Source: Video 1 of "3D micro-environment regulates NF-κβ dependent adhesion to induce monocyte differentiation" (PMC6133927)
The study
The authors use human monocytic THP-1 cells, with other monocyte and macrophage cells for comparison, to ask how chemical inducers and the physical surroundings of a cell relate to its adhesion and its differentiation into a macrophage.

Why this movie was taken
It is the untreated control at 0 h after seeding on glass, to be compared with control cells at 1 h and with cells 1 h after the inducer PMA. It is a single-panel, label-free greyscale movie by reflection interference microscopy (60x, 1.22 NA water immersion objective, extra 1.5x magnification, EMCCD camera). Brightness reports the distance between the plasma membrane and the glass: regions closer to the glass look darker because of destructive interference. The printed label reads "Control 0 hrs, THP-1 cell"; this is the condition, not a running clock. The area outside the cells is uniform grey, probably from image processing, which the paper does not describe. Frame interval, total duration and scale are not given.

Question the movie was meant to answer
In untreated cells just after seeding, how is membrane-glass proximity distributed under each cell, and how does it behave over time?

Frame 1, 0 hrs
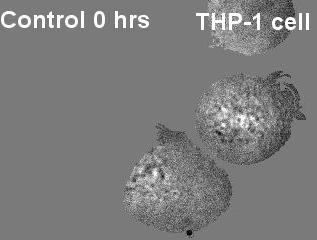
THP-1 cells are monocyte-like leukaemia cells that normally grow in suspension. To hold onto glass, such a cell must bring its ventral membrane through its glycocalyx to the surface, engage integrins there and flatten by actin-driven protrusion. In other work, PMA activates protein kinase C and drives these cells toward an adherent, macrophage-like state. These cells have had neither PMA nor time, so they set the baseline: how much close contact forms unprompted, and whether it lasts.

Two whole cells and part of a third have settled but look little spread, with compact, rounded footprints and no continuous dark zone of tight contact under the cell body. In the middle cell, the central membrane is a bright mosaic with small dark spots, suggesting that it is held mostly away from the glass and approaches it only locally; granules above the membrane could add to this texture. The lower cell has a similar patch off-centre. The darkest areas are the curved, fringed folds of the middle cell, the pointed flap of the lower one and, just as dark, the margins along one side of the cells. All three cells darken toward that side, so uneven illumination may explain the margins and folds; the flap lies away from it and is the better candidate for close apposition, perhaps as a thin ruffle or early lamellipodium. One frame cannot show whether any contact is stable.

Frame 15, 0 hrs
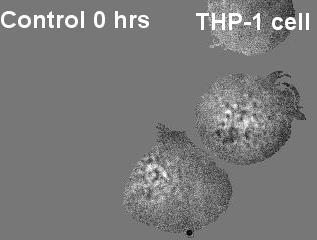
The ventral membrane of these cells is restless but makes no lasting new contact. In the middle and lower cells, the dark spots and bright patches rearrange repeatedly while the mosaic keeps to the same region, central in one and off-centre in the other. The dark cluster on the lower side of the middle cell's mosaic weakens midway and strengthens again, but some dark spots remain there in every frame. The membrane in that place therefore probably stays low on average while its fine relief changes. Mature integrin contacts should keep their shape as well as their place, so this looks more like a loosely held membrane fluctuating in height, probably through thermal undulation and cortical actomyosin activity; granules moving above it could contribute.

The smoother surrounding membrane shows only fine noise. The folds and flap stay equally dark and do not widen inward, so they grow no new close zone. Every outline is identical from frame to frame and ends in a featureless fill, as expected if one fixed processing mask was applied. The outline therefore cannot show whether these cells spread, protrude or retract, and the folds and flap could still be active at their tips.

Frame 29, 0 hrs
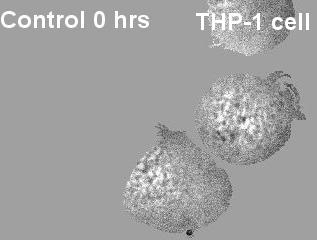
The ventral membrane keeps fluctuating over the same part of each cell, and still no contact consolidates. In the middle cell, the lower border of the mosaic gathers for several frames into a continuous bright band, shaped like a shallow U, directly above the dark cluster, then breaks up again. A raised strip lying against a low one suggests that the membrane buckles locally, or that elongated organelles line up above it for a time. The cluster itself changes shape but stays as dark as before, so the membrane there probably lies low without being firmly anchored. A dark spot stands out near the middle of this cell at the end.

In the lower cell, the ring-like bright patch breaks up into a finer mosaic, which widens and narrows between frames, so this is turnover rather than progressive detachment.

The overall brightening is not membrane lifting, because the blank fill outside the cells shifts by the same amount; it is a uniform display offset and leaves local contrast intact. The smooth membrane beside the mosaics stays featureless, so the fluctuation is regional. That membrane may be more evenly held by its cortex, or the mosaic may partly reflect moving granules in organelle-rich cytoplasm.

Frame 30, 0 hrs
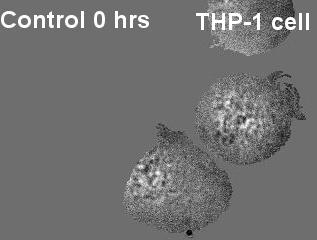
The ventral membrane still fluctuates without building stable adhesion. In the middle cell, the small dark spot near the centre stays in place beside a bright patch, but it broadens and becomes shallower, with a paler part beginning to show inside it. The dark cluster on the lower side of the mosaic loses some of its depth in the same step. Both low sites therefore change together while keeping their positions, which suggests that the membrane has preferred low sites, perhaps where the cortex or a few weak receptor bonds hold it near the glass. Their changing shapes argue against mature integrin contacts, and organelles lying above could also fix the pattern.

In the lower cell, the mosaic now shows fewer, coarser bright patches in the same off-centre region. The whole image dims by a uniform offset, so this is not the cells sinking onto the surface. The flap and folds keep their darkness, but the fixed outline leaves spreading unreadable.

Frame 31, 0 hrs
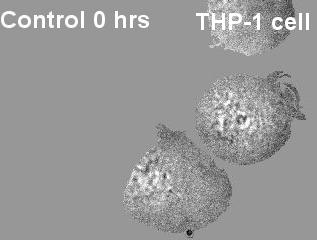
The ventral membrane keeps reshaping locally without consolidating adhesion. In the middle cell, the central dark spot has persisted but resolved into a dark ring with a paler centre, partly enclosed by a bright rim. Concentric bands like these would fit a shallow dome or dimple, where the membrane-glass gap changes steadily with radius. A round vesicle or granule just above the membrane could give a similar pattern, which weakens my reading of this spot as a simple low, tethered site. A podosome, with its adhesive ring around an actin core, is possible in this lineage, but one isolated ring is poor evidence for it.

The dark cluster on the lower side of this cell's mosaic stays about as dark as before while its spots shift. In the lower cell, a distinct dark spot emerges at the inner side of the mosaic, a new local dip or a granule arriving above the membrane. The flap and folds keep their darkness, while the fixed outline says nothing about spreading.

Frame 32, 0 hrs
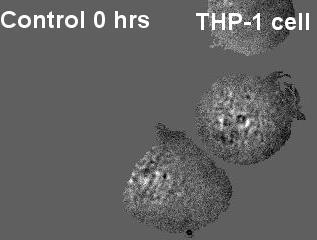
The ventral membrane is still fluctuating around recurring low sites, with no sign of lasting adhesion. In the middle cell, the central ring persists in place with its paler centre, and its bright rim remains strongest on one flank. A gap that changed evenly around a symmetrical dome should give an even rim, so the structure is probably tilted, or a granule above it lies to one side. Its persistence makes it the most stable feature of the mosaic for now, but does not establish adhesion.

The dark cluster on the lower side of this mosaic condenses into a somewhat darker spot, and a small dark spot stands out nearer the folds. In the lower cell, the dark spot at the inner side of the mosaic stays put while the bright patches around it rearrange, so low sites and mobile membrane coexist there too.

The general darkening is the same uniform offset and not closer contact. The flap and folds show no change in darkness.

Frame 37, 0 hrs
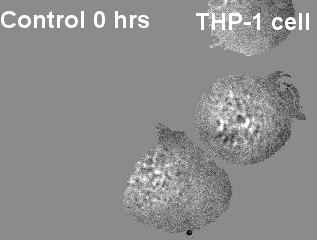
The ventral membrane keeps reshaping, and even its more persistent low sites prove temporary. In the lower cell, the dark spot at the inner side of the mosaic, which I described as staying put, fades early and does not return as the mosaic breaks into finer patches. The membrane there has probably lifted or flattened, as expected for a weak tether or passing granule rather than an integrin-anchored contact. A compact bright spot just outward of it lasts through most of the interval, so a raised point can be as steady as a low one.

In the middle cell, the central ring holds its position, but its pale centre darkens until the ring becomes a solid dark spot, and its bright rim nearly closes before shrinking back to one flank. This fits a deformable dimple, or a granule shifting height above the membrane, better than a stable podosome. The dark cluster beneath it splits into short streaks between bright patches, so that low region is being remodelled without growing.

The flap and folds keep their darkness; the fixed outline leaves spreading unreadable.

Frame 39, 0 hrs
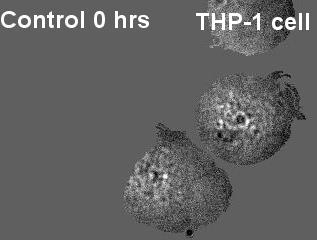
The ventral membrane is still deforming in place rather than building adhesion. In the middle cell, the bright rim around the persistent dark central spot closes again into an almost complete ring, with a smaller, fainter ring beside it. Repeated opening and closing around a fixed site fits a dimple whose slope and height vary, or a granule bobbing above the membrane. A second ring slightly raises the chance of podosomes, but it is new, so it could equally be another vesicle or transient dimple.

On the lower side of that mosaic, the streaks merge into a dark band with one distinct spot, so the membrane has probably dipped again at this recurring low site. In the lower cell, a dark spot appears beside a compact bright one as the surrounding patches rearrange, suggesting steep local relief.

The flap and folds neither darken nor widen inward, so no close zone is growing there.

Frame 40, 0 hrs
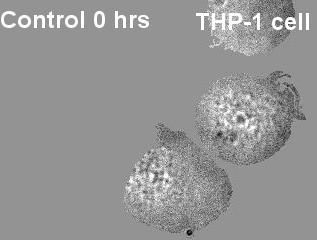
The ventral membrane goes on deforming without any contact consolidating. In the middle cell, the smaller second ring dissolves into irregular patches, so it was a short-lived dimple or passing vesicle, and the slight support it gave to podosomes is gone. The central dark spot stays in place, as deep as before and still almost enclosed by its bright rim, so this site is steadier than its neighbours over the same step.

On the lower side of this mosaic, the dark band resolves into two spots, one of them at the site of the earlier distinct spot. That low site has therefore outlasted its surroundings, perhaps through a few weak bonds, but it has not grown. In the lower cell, the bright spot of the pair fades and the dark one softens into the surrounding mosaic.

The strong overall brightening is a uniform offset and not membrane lifting.

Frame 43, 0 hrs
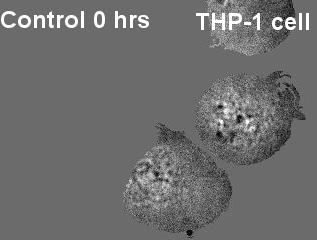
The ventral membrane now dips at more points at once, but these low sites still do not join into a lasting contact. In the middle cell, the persistent central site loses most of its bright rim and ends as a compact dark spot with a bright patch on one flank. Its core stays as low as before, so the relief around it has flattened without the site itself being lost. The two spots on the lower side of the mosaic blur together and then separate again.

A third dark spot appears abruptly at the mosaic's far edge, and in the lower cell a dark loop and a short chain of spots replace much of the bright patchwork. Changes this sudden suggest local membrane dips or granules arriving above the membrane, rather than gradually growing integrin contacts. Both are seen only at the end, so their lifetimes are unknown.

The sharp overall dimming is a uniform offset and does not mean closer contact.

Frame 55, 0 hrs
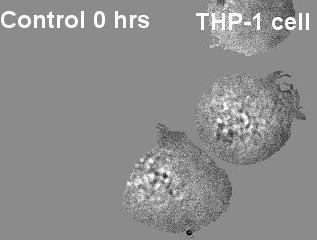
The ventral membrane still makes only transient close approaches, and most of the new low sites from the last interval do not last. In the middle cell, the spot at the mosaic's far edge vanishes almost at once, returns briefly at the same place and goes again. Two dark spots appear nearby later and also go, more like brief dips or passing granules than growing contacts.

Even the central site is less constant than I described: it becomes a ring with a pale centre, darkens again, blurs and ends as a bright arc around a weak core. Its position recurs, but its height or the granule above it does not hold steady, further weakening the case for a podosome. The cluster below weakens and then recovers.

In the lower cell, the dark loop dissolves, while dark spots sharpen among bright patches at the mosaic's inner side and texture appears slightly farther inward. One of these spots persists through the later part of the interval, so local relief has increased, but adhesion is unproven. The flap and folds keep their darkness.

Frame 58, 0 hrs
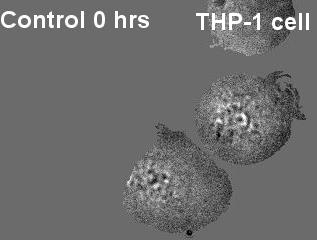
The ventral membrane again returns to a few favoured low sites, while the relief around them comes and goes. In the lower cell, the dark spot at the mosaic's inner side stays in place but softens midway before sharpening again, and a second low patch beside it grows into a small dark cluster. The texture that had reached farther inward fades early and the bright patches shrink, so the increase in relief I described was a fluctuation rather than a spreading contact.

In the middle cell, the central site regains a dark core inside an almost closed bright rim, and one spot in the cluster below stays dark as its neighbours fade. Weak bonds or local cortical anchoring could hold such sites low, though granules parked above them remain possible; none enlarges as a maturing adhesion might.

The flap and folds are unchanged in darkness, while the fixed outline leaves spreading unreadable.

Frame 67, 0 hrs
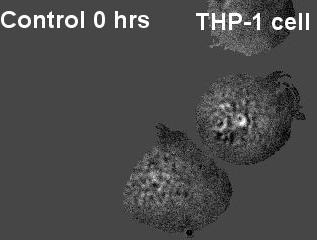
The ventral membrane reverses its relief at some favoured low sites, so even these are not firmly held. In the lower cell, the dark spot and small cluster at the mosaic's inner side disappear early, and a compact bright spot takes over nearby, lasts most of the interval and then dissolves into a broader mosaic. The membrane has probably lifted there and then settled unevenly, or granules have exchanged places above it; a mature integrin contact should not be lost so readily. Texture now reaches farther toward the flap and inward, but as scattered dips rather than a joined contact, and similar widening has reversed before.

In the middle cell, the central ring holds for most of the interval; in the last two frames its dark core shrinks and its rim thickens into a bright flank. Before that, a second ring has formed beside it around a dark spot and lasts through the final few frames. Its later fate is unknown, so it does not yet support podosomes. The dark cluster below persists while its spots shift.

The final darkening is a uniform offset and does not show closer contact.

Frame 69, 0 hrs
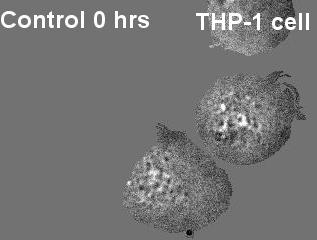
The ventral membrane keeps returning to the same low sites without consolidating any of them into adhesion. In the middle cell, the second ring survives the interval as a dark core flanked by a bright arc, so it outlasts the earlier, short-lived one. The central site's rim reopens around its small dark core. Two adjacent lasting rings make podosomes slightly more plausible, but their uneven, changing rims fit dimples or overlying granules as well. A bright arc above the second ring condenses into a compact spot, probably a local lift or a shifting granule, while the dark cluster below softens in outline but stays low.

In the lower cell, the mosaic coarsens and then sharpens into separate dark spots between bright patches. One dark spot at its inner margin persists, but no joined contact forms around it. A bright spot near the outer edge, seen there before and faint at the start of the interval, strengthens again, so lift recurs at that place too.

The flap and folds keep their darkness.

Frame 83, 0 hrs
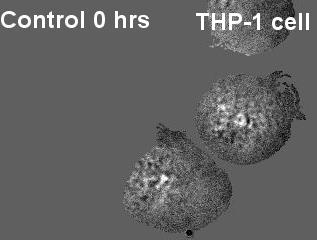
The ventral membrane keeps remodelling the same low sites, and none matures into adhesion. In the middle cell, the second ring breaks into irregular patches, so its brief persistence no longer supports podosomes. The central site's dark core shrinks until the spot is almost wholly bright, then reopens as a nearly closed bright ring around a small, paler core, with a dark streak along its outer flank. The site recurs, but its relief can nearly invert, as expected for a dimple changing height or a granule moving above it, rather than a fixed adhesive ring. The cluster below weakens, sharpens into separate dark spots, then softens again, without ever clearing.

In the lower cell, the bright spot near the outer edge disappears. At the inner margin, bright patches join into a V over several frames, and one arm of it then stands alone as a compact, slanted bright patch beside a dark spot. The membrane there is probably lifted along a short ridge, or lies beneath an elongated organelle. The flap and folds keep their darkness.

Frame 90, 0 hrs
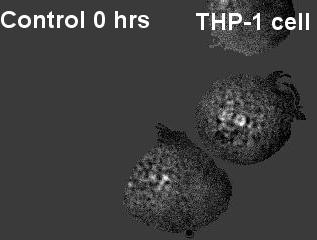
The ventral membrane holds a few features steady in this interval, but the steadiest are bright ones, so persistence here does not mean adhesion. In the lower cell, the compact bright patch at the mosaic's inner margin lasts throughout and keeps its slanted shape while the dark spots beside it shift and blur. The membrane is probably held away from the glass there, perhaps along a shallow cortical fold or beneath an elongated organelle.

In the middle cell, the central site stays a nearly closed bright ring around a small core, with the dark streak still along its outer flank; the core grows paler in the last frame. This is its calmest stretch since its relief nearly inverted. At the end, bright patches beside it form a looser second ring, but earlier ones dissolved, so it adds little support for podosomes. The cluster below softens, then darkens again relative to its surroundings.

The strong final dimming is a uniform offset and not closer contact.

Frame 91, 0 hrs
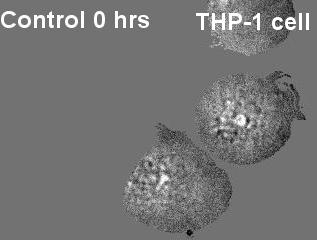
The ventral membrane stays raised at its steadiest sites, again without adhesion forming. In the middle cell, the central site's small core fills in until the ring is almost a solid bright disc. The dark streak persists on its outer flank, with a bright spot just beyond. My earlier description of this as a recurring low site no longer fits: the membrane there is now probably lifted beside a narrow dip, or lies beneath a rounded granule. The loose second ring has opened into patches, so it again gives no support for podosomes. The cluster below remains as dark spots around a paler patch.

In the lower cell, the slanted bright streak holds its place and thickens slightly at one end, while smaller dark spots around it rearrange. A bright spot at the outer edge is present at both ends of the interval, so lift recurs there too.

The strong overall brightening is a uniform offset that leaves local contrast intact, so the filling of the core is a local change.

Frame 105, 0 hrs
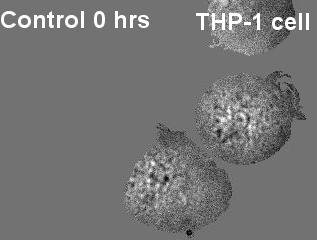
The ventral membrane reverses its relief at both of its steadiest raised sites, so being held away from the glass is no more permanent here than close approach. In the lower cell, the slanted bright streak shrinks and disappears partway through, and within two or three frames a compact dark spot forms almost at the same place and recurs to the end. Another dark spot, which appeared slightly earlier, lies farther out in the mosaic and weakens. The membrane has probably dropped at both points, or overlying organelles have moved away; the inner spot could be a first contact, but earlier ones like it were lost.

In the middle cell, the solid bright disc reopens into a ring, breaks into patches, then returns as a thin ring around a grey core. This recurring place with changing relief fits a dimple or granule better than a podosome. The cluster below softens, then darkens into a spot and a slanted streak.

The flap and folds keep their darkness; the fixed outline leaves spreading unreadable.

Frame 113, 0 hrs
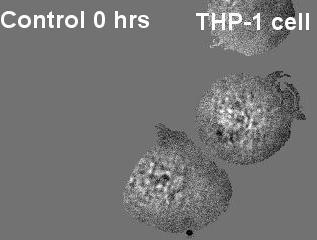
The ventral membrane holds one low site in the lower cell for longer than I expected, but still without clear adhesion. The dark spot that replaced the bright streak stays strong at first, almost merges into the mosaic midway, then darkens again at the same place and joins a neighbouring dip as a short slanted patch. The membrane there probably lifted briefly and settled back, perhaps guided by weak bonds or local cortical tension. An integrin contact that was maturing should not have faded on the way, and an organelle drifting above remains possible. The other dark spots farther out in the mosaic rearrange or fade.

In the middle cell, the central ring blurs, regains a dark core within a bright rim late on, then loses most of that rim except on one flank. The cluster below softens and redarkens, with its outer spot strongest.

The lower cell's restless region has slowly widened inward, from about 36% of the cell's interior early in the movie to about 47% now, while the middle cell's has kept its size. The widened part flickers rather than darkening steadily, so more of the membrane is loose or overlain by moving granules, not more of it attached.

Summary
THP-1 cells normally grow in suspension. To adhere, a cell must bring its ventral membrane through the glycocalyx to the glass, bind it through integrins and spread by actin-driven protrusion. Throughout this movie, labelled 0 h with no running clock, the untreated cells showed restless membrane and no growing zone of close contact. Changing dark and bright patches stayed central in the middle cell; in the lower cell they began off-centre and slowly widened inward, from about 36% of the cell interior to about 47% by frame 113 and half thereafter. In the middle cell, the central site had a dark core around frames 29-52, was bright around 66-99 and dark again by 111. The dark cluster below it changed shape and strength but never cleared in any of the 299 frames. In the lower cell, one site switched from raised to low at about frame 97 and back by about frame 116. Thermal undulation and cortical actomyosin probably drive these fluctuations, though moving granules could contribute. The flap and folds kept their darkness. The outlines come from a fixed mask, so spreading at the edge cannot be judged.

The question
The movie answers partly. Membrane-glass proximity looks uneven under each whole cell: small, changing low sites lie among raised patches in one region, and smoother, steady membrane surrounds them. The darkest broad areas are the flap, the folds and the margins on one side; shading across the cells may explain all but the flap. Approach is local: the fine pattern loses most of its likeness to itself within about ten frames, yet a few places, above all the middle cell's lower cluster, stay low on average throughout. No site expands into a continuous contact. The paper's 1 h control cells show a similar confined mosaic, whereas one of the two cells shown 1 h after PMA has a broad dark zone under its body that lasts the whole movie, so a sustained low zone can be detected by this method. Absolute gaps cannot be read: in other work interference brightness rises with height only to about 100 nm and then oscillates (PMC10787898), and granules may contribute. Without a frame interval, rates and lifetimes in seconds remain unknown.

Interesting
1. Fluctuation is confined to one region of each whole cell, and that region widens inward in the lower cell. This could reflect a weaker membrane-cortex link, or organelle-rich cytoplasm above. The confinement is clear; its cause is uncertain. Dual-wavelength interference imaging with membrane and organelle labels would separate them, and blebbistatin or latrunculin would test the cortex.

2. Low sites recur in place while their relief changes or inverts. Weak receptor bonds, cortical dimples or parked granules could explain this. I am fairly sure of the recurrence and doubt podosomes. TIRF of labelled integrin, vinculin and F-actin, with integrin-blocking antibodies, would test it.

3. The folds and flap stay dark while nearby membrane fluctuates. They could be early attachment points or passive, thin, close-lying extensions. My confidence is low because shading is uneven and the mask fixes their edges. Raw images, actin labelling and gentle flow would show whether they anchor the cells.

